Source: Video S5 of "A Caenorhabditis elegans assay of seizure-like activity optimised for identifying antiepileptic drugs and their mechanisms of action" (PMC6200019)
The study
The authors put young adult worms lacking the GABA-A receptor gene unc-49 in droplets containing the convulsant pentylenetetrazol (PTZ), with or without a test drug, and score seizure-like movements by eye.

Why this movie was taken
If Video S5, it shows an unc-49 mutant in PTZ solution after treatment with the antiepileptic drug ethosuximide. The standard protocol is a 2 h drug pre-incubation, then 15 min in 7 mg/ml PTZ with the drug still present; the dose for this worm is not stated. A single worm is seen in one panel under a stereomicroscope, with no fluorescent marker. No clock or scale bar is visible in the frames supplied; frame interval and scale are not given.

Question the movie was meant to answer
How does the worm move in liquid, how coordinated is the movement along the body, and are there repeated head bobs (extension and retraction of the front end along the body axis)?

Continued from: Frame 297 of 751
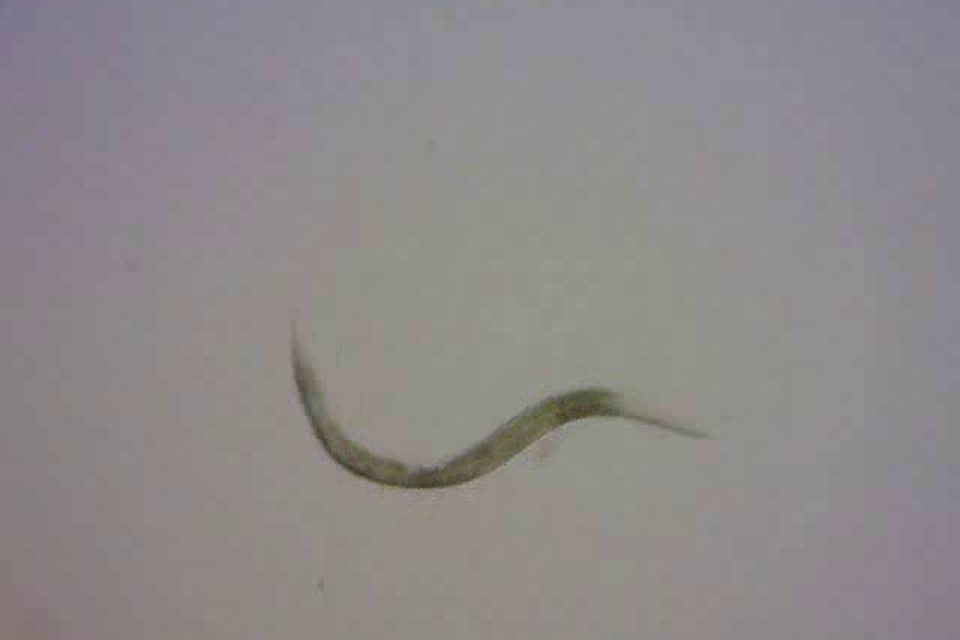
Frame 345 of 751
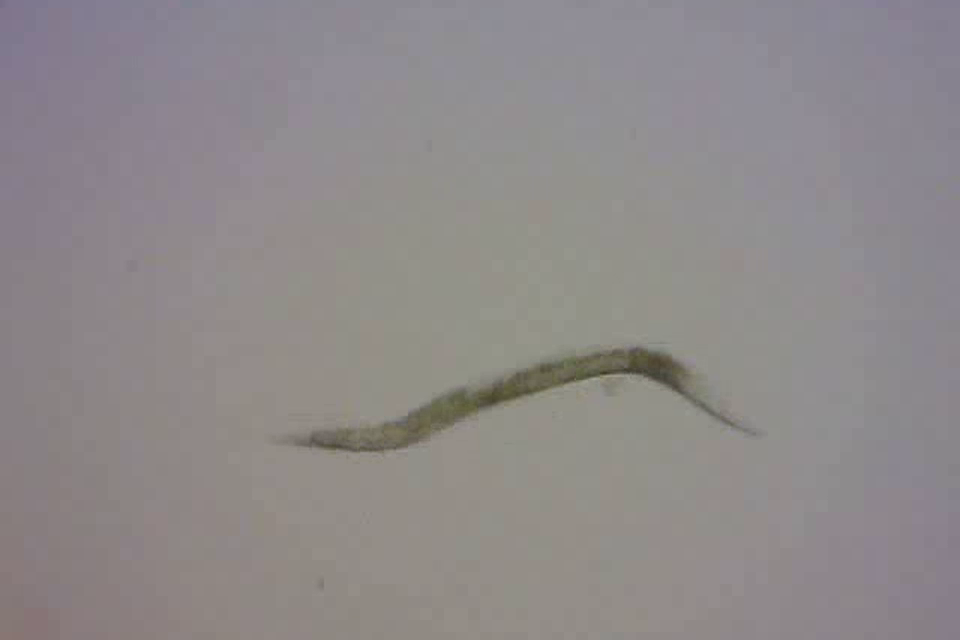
The motor circuit first loses a bend, then carries the next ones all the way along the body, and the worm swims forward. The bend toward the lump-bearing side at the front of the gut disappears as the pale end whips across and the trunk opens into a shallow arch. The far half straightens without visibly joining that bend, and the arch then deepens into a U.

The next lump-side bend does propagate: it forms at the gut boundary, appears in the far half, and remains as a small curl near the tail-like tip. The opposite bend follows it from front to midbody to far half, while a new lump-side bend starts behind it. So the lump-side strip can be recruited posteriorly; early head reversal or delayed relaxation could explain the intermittent failure, though midbody itself bends only weakly toward the lump. The body advances about a sixth of its length with the pale end leading, so these waves are producing thrust without UNC-49, which strengthens the head assignment.

The sides alternate with no clear shortening. The pale tip sweeps sideways, sometimes too faint to measure, and shows no repeated head bobbing.

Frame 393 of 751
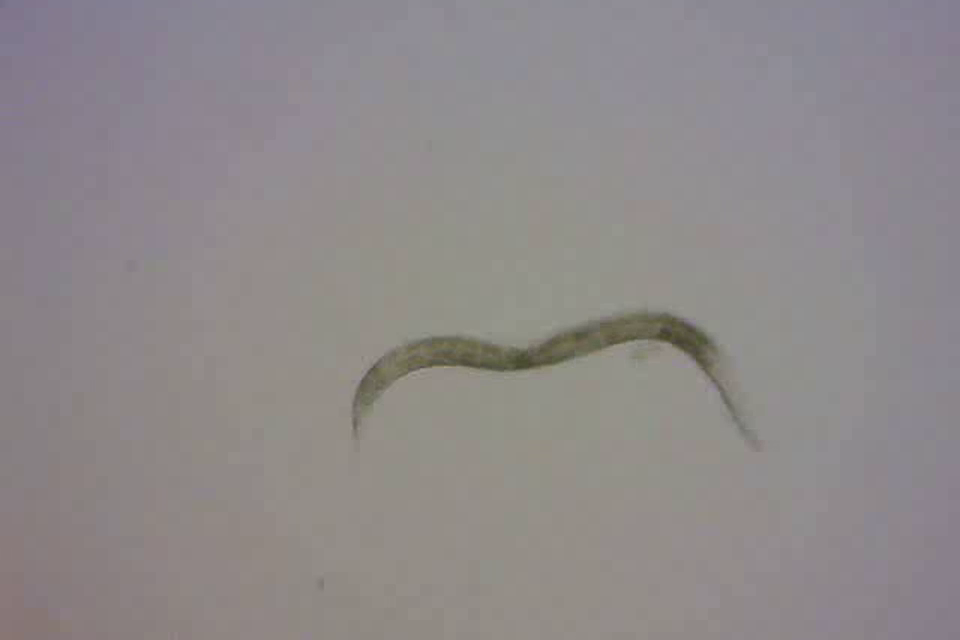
The motor circuit sends bends from front to rear through more than one cycle, then fails to clear the last one evenly. The lump-side bend at the front reappears in the far half as an opposite bend forms ahead of it, and the worm soon carries three alternating bends. That opposite bend then shifts behind midbody, and the next lump-side bend follows it. Nearly the same three-bend posture recurs after about 24-26 frames, and the front bends repeat at that spacing, so this is a rhythm rather than chance resemblance. The worm again advances pale end first, by about a tenth of its length, as expected if complete waves make thrust.

The second time, the opposite bend flattens at midbody while the far half stays bent toward the lump and its tail-like tip curls more tightly. Muscle there is probably slow to relax without UNC-49, or posterior recruitment on the other side is weak. The body is not clearly shorter, arguing against whole-body co-contraction. The pale end sweeps sideways, broad on one swing and needle-thin on the other, without repeated retraction, so no head bobbing is shown.

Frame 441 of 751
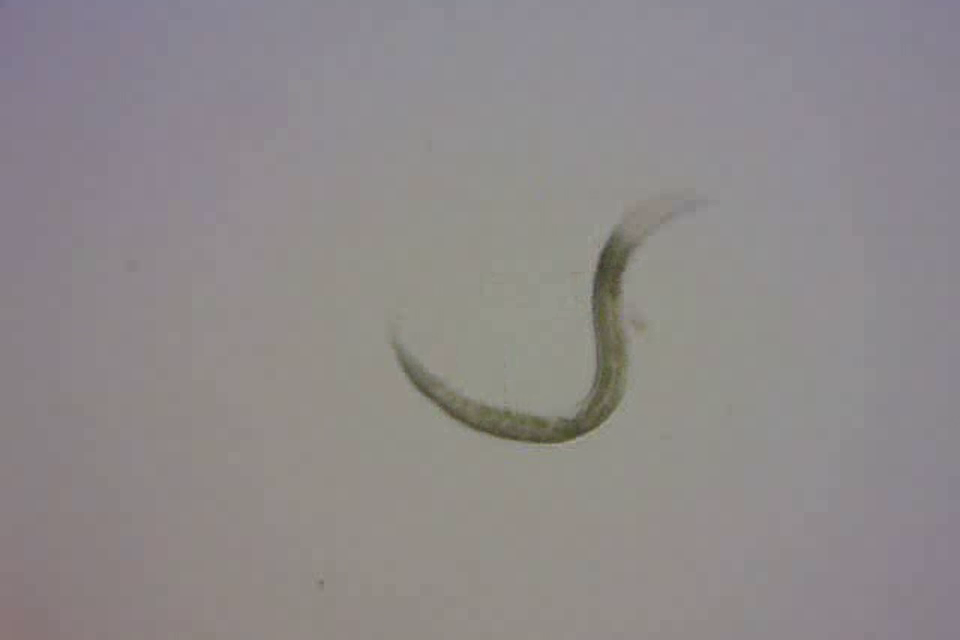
The motor circuit starts bends toward the lump-bearing side at the pale end, but they do not visibly take over midbody here. First the old three-bend posture gives way: the trunk stretches out straight without clear shortening, then bends deeply away from the lump. The pale end swings toward the lump but only opens the front third, while the midbody arch persists. The arch then tightens until both ends meet in a loop, before the pale end swings out again, making an S.

The far half keeps a weak lump-side bend until the loop erases it, so muscle there probably relaxes late without UNC-49. Early head reversal could cut the outward bend short. The loop and S resemble postures about 24 frames earlier, in step with the rhythm of the front bends.

The pale end stays broad and similar in length while the trunk is nearly still, arguing against bobbing. A clear strip shows beside the gut on the flank opposite the lump, and the midbody notch lies on that flank too. A notch there is where the vulva normally opens, so this is probably the ventral flank, with the lump on the dorsal side, and the persistent arch is a ventral one.

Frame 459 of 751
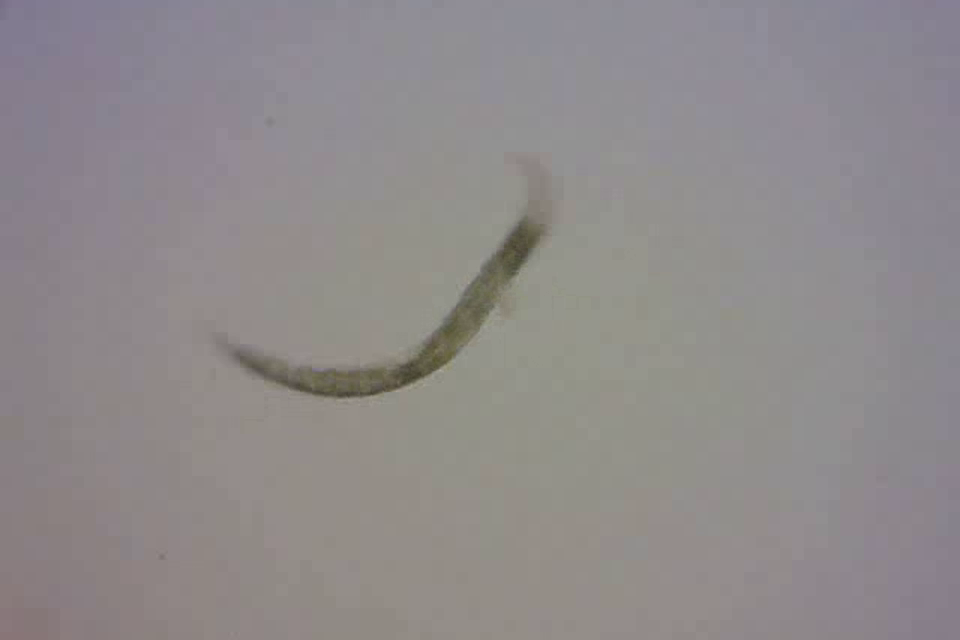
The motor circuit starts another bend toward the lump, but it fades in the front third instead of replacing the midbody arch. The bend sharpens at the gut boundary and nearly pauses while the arch behind it slowly opens. The pale end then swings back quickly, while the front gut is still bent toward the lump. Only afterward does that bend flatten, and the old arch redeepens behind midbody.

This order favours early head reversal: midbody muscle was apparently still relaxing, perhaps slowly without UNC-49, when the next command arrived. Lost stretch feedback could then keep the opposite strip from being recruited. Because such failures keep recurring on the lump side, I was too quick to discount a side bias; weaker excitation of that strip remains possible, though it can propagate.

The worm is not clearly shorter when most extended, arguing against strong co-contraction. The pale end looks stubby only while smeared in its sideways swing, so no repeated head bobbing is shown.

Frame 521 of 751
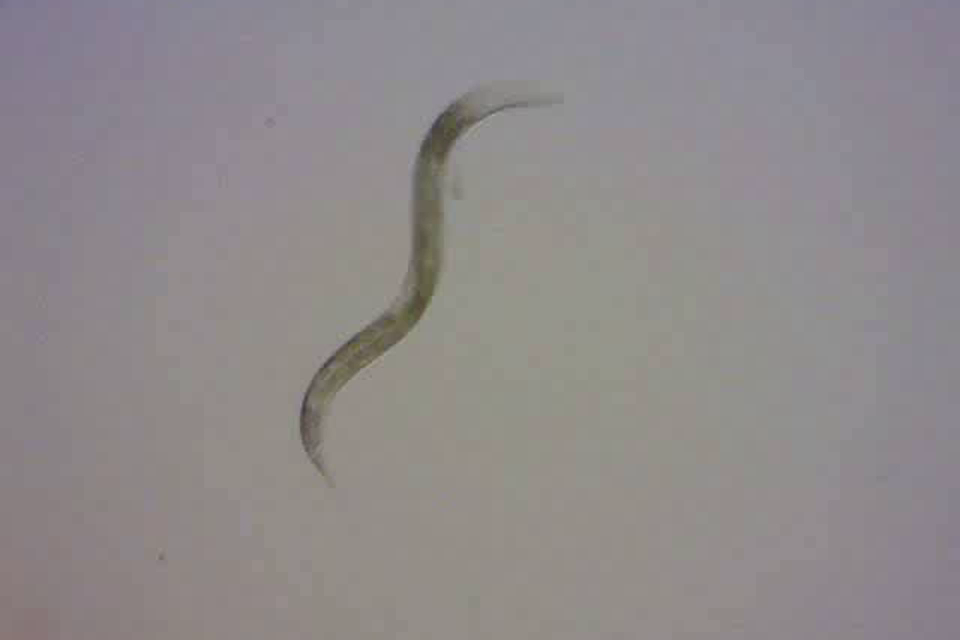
The motor circuit recovers from the aborted bend and settles into alternating waves. The old arch first closes almost into a ring, then slides into the far half as a U while the front opens toward the lump. Twice afterward, the pale end leads a front bend toward the lump, and a lump-side bend next appears in the far half as the front arches the other way. By the end, that second bend has moved to the tail-like tip, the arch has shifted to midbody, and a new lump-side bend begins in front. The far-half bend is much stronger the second time, so recruitment of that strip improves and failure there is not fixed.

Front bends return after 20 and then 26 frames, so the rhythm is steady but not exact. Cholinergic drive and stretch feedback probably sustain it without UNC-49.

Around frames 487-491 the worm briefly looks almost a fifth shorter, and the pale end is stubby with a dark tip. Both ends lose focus while midbody stays sharp, and the trunk does not thicken as a shortening body should, so the worm is probably tilted in depth. A brief contraction cannot be fully excluded, but it happens once and does not recur as bobbing.

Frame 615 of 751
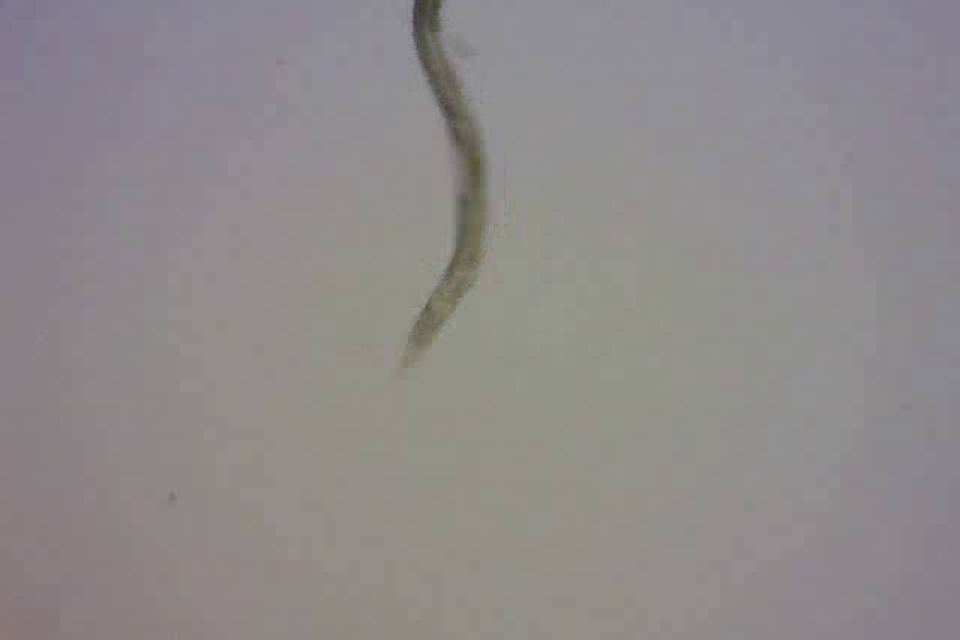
The motor circuit sends one strong wave, stalls for two short beats, then recovers, and the worm's progress follows the same course. The arch away from the lump first fills the front half, then moves behind midbody as the pale end swings out. It curls the tail-like tip toward the same side, replacing the old lump-side bend there. The worm gains a little ground, pale end first. Around frames 545-580 the pale end swings toward the lump twice, only about 18-20 frames apart, but barely bends the front while the arch stays at midbody and tightens into a U. Progress stops during these two beats.

A stronger lump-side bend then deepens at the gut boundary, a weak one later appears in the far half behind a renewed front arch, and the worm moves on again and extends into a shallow S. Complete waves therefore probably produce the thrust despite UNC-49 loss, and early head reversal over midbody muscle that is still shortened could explain the stall. Fluid drift could contribute to the movement.

The body looks shorter at the end only because the pale end and front gut have left the view. Head bobbing therefore cannot be scored there; earlier the pale end mainly sweeps sideways.

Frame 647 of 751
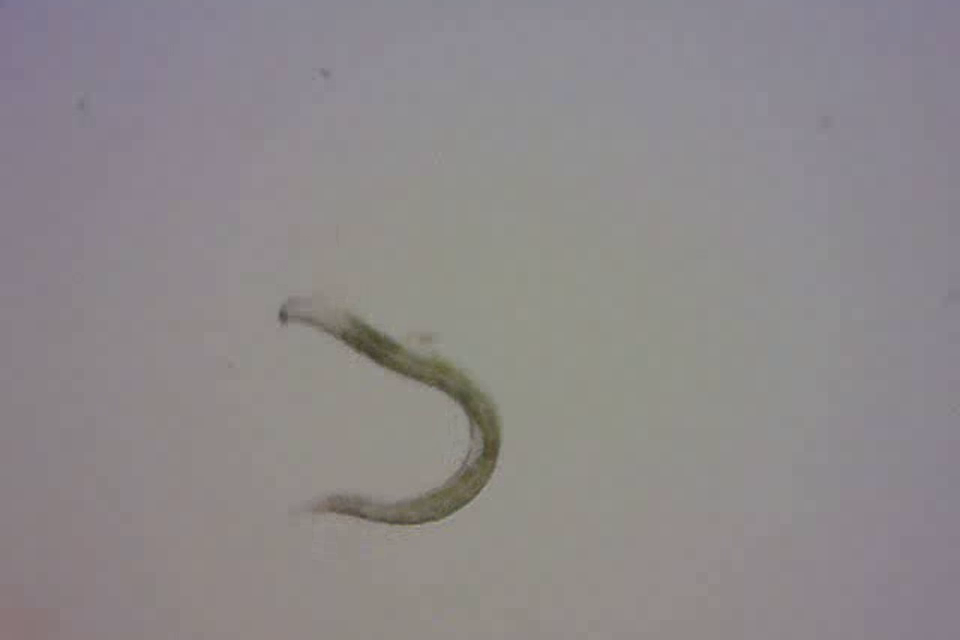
The motor circuit completes one brisk handover, then slows and cuts the next bend short. A lump-side bend reaches midbody and then the far half, while the front arches away from the lump. As this arch moves behind midbody, the pale end swings toward the lump, slowly starting a new bend at the front of the dark gut. The pale end then turns back. The front bend fades to a slight curve and the arch becomes a U, erasing most of the tail-like end's lump-side curl. This again fits early head reversal while midbody muscle is still shortened, probably relaxing slowly without UNC-49.

During the slow phase, the lump shifts sideways but hardly forward relative to specks, so thrust lapses when the wave stalls. The clear strip is inside the arch, opposite the lump, confirming that they do not share a side here.

The translucent front shortens somewhat as its tip turns dark and blunt. Tilt or curling could explain this; one slight change is not repeated bobbing.

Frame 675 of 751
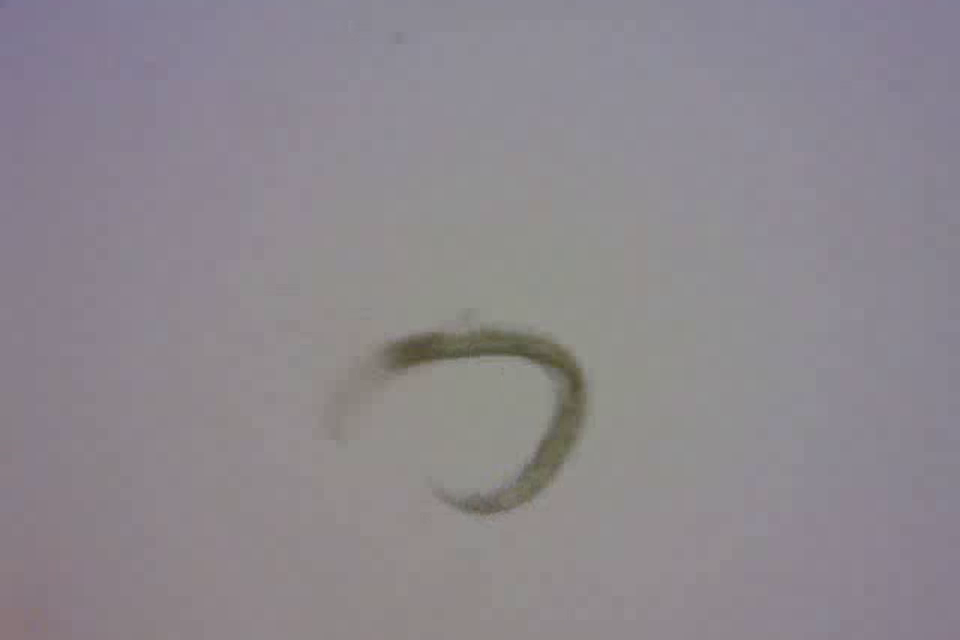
The motor circuit drives one bend to its extreme, slowly releases it, then appears to cut the next one short. The pale end curls away from the lump until the ends cross, while the arch invades the tail-like half and erases its old lump-side curl. The pale end then swings out, and a lump-side bend grows gradually at the front of the dark gut, making an S. It whips back much faster than it went out, flattening that front bend and restoring a C; the far half never visibly joins the lump-side bend, although a brief passage could be missed.

Early head reversal before slowly relaxing midbody muscle lengthens still fits. But the loop also closes toward the clear-strip side, so stronger drive to that strip could contribute. The lump advances slightly, then loses some ground as the head returns, showing that incomplete waves yield little net thrust. The pale end looks long and thin on the outward swing, then smears sideways, without repeated bobbing.

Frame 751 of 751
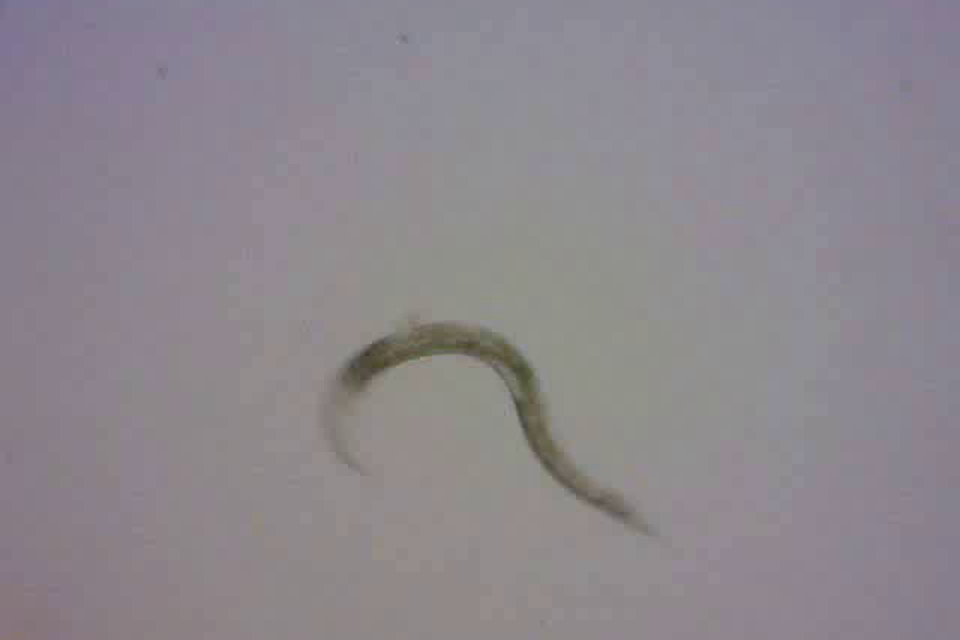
The motor circuit repeats a stalled stroke, then sends a bend toward the tail-like end. Twice the pale end swings toward the lump and bends only the front gut before a C returns; both postures recur after about 22-25 frames, the same rhythm as before. On the second return the far half is almost straight instead of curled, so its inner muscle has probably relaxed further. The next lump-side bend is stronger, the old arch opens, and a lump-side bend then occupies the far half while the front arches the opposite way. That order fits delayed muscle relaxation without UNC-49 limiting recruitment. It also shows that the lump-side strip can still be recruited, although most attempts here failed on that side.

The lump gains little ground during the stalls and more during the handover, so propagation probably restores thrust. Around frames 741-745 the pale end looks short and dark-tipped as it curls, probably out of the plane of view; otherwise it sweeps sideways, without clear repeated retraction. Thus this worm is irregular but coordinated, without demonstrable head bobbing; only a matched PTZ control could credit ethosuximide.

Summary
This adult *C. elegans* swims by alternately shortening its dorsal and ventral body-wall muscles. The translucent end, almost certainly the head, starts each bend, and the motor circuit passes it toward the tail. Without UNC-49, the GABAergic motor neurons cannot relax the opposing muscle by their usual route, so cholinergic drive, its withdrawal, stretch feedback and elastic recoil probably sustain the alternation.

The front bends toward the lump-bearing side about every 24 frames (mostly 20-30), and bends take about half that time to appear in the tail half. Bends passed cleanly by frames 93-107. A fold at the front of the gut then faded (frame 123), the worm rolled half a turn about its long axis, and an arch formed on the opposite muscle strip (frame 139); it rolled back by about frame 187. Complete waves (frames 147, 319-393, 497-525) were mixed with front bends that faded before recruiting midbody (frames 273-299, 413-459, 549-579, 667-717). The worm swam forward about a quarter of its length over frames 299-395, paused around 549-575 and gained little during the late stalls.

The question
The movie answers this largely. The worm thrashes with alternating bends that travel from head toward tail, so its movement is coordinated but irregular, and the wave weakens toward the rear. The head mainly sweeps sideways, and no repeated extension and retraction along the body axis occurs. The head looks short with a dark tip only in brief, isolated episodes (near frames 25, 195, 487, 647 and 743), each lasting roughly 6-12 frames; curling or tilting out of the plane fits these best. Near frame 489 the whole body looks almost a fifth shorter without thickening, with both ends out of focus, so tilt is likelier than a contraction. The head was out of view around frames 609-623. The movie cannot attribute the movement to ethosuximide: the treatment is inferred, an untreated mutant in saline remains possible, and the companion movies, several showing much slower worms, carry no labels.

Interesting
First, the bending is lopsided. Midbody is bent away from the lump, toward the notch flank that is probably ventral, in about four-fifths of the measurable frames, and about half of the front bends toward the lump fail to bend the tail half strongly. The midbody arches stayed on the notch flank when the worm was turned over, so the bias belongs to the body. Early head reversal over muscle that is still shortened, or a weaker opposite strip, could cause it. I am sure of the pattern and unsure of the cause. Muscle calcium imaging, with UNC-49 restored in muscle, would test it.

Second, the worm often carries an S or three alternating bends, whereas swimming wild-type worms usually hold broad C shapes. Other unc-49 mutants also swim with shorter, shallower waves at lower frequency than wild type [PMC7986531], so this need not reflect a drug. Slow relaxation could shorten the wave. Matched wild-type and mutant worms, with and without each drug, would separate these.

Third, forward progress lapses when waves stall and returns when they run the whole body. I am fairly sure of this link within the stretches where the background stays still; fluid drift is the main doubt. Tracking the body centre against passive beads would test it.

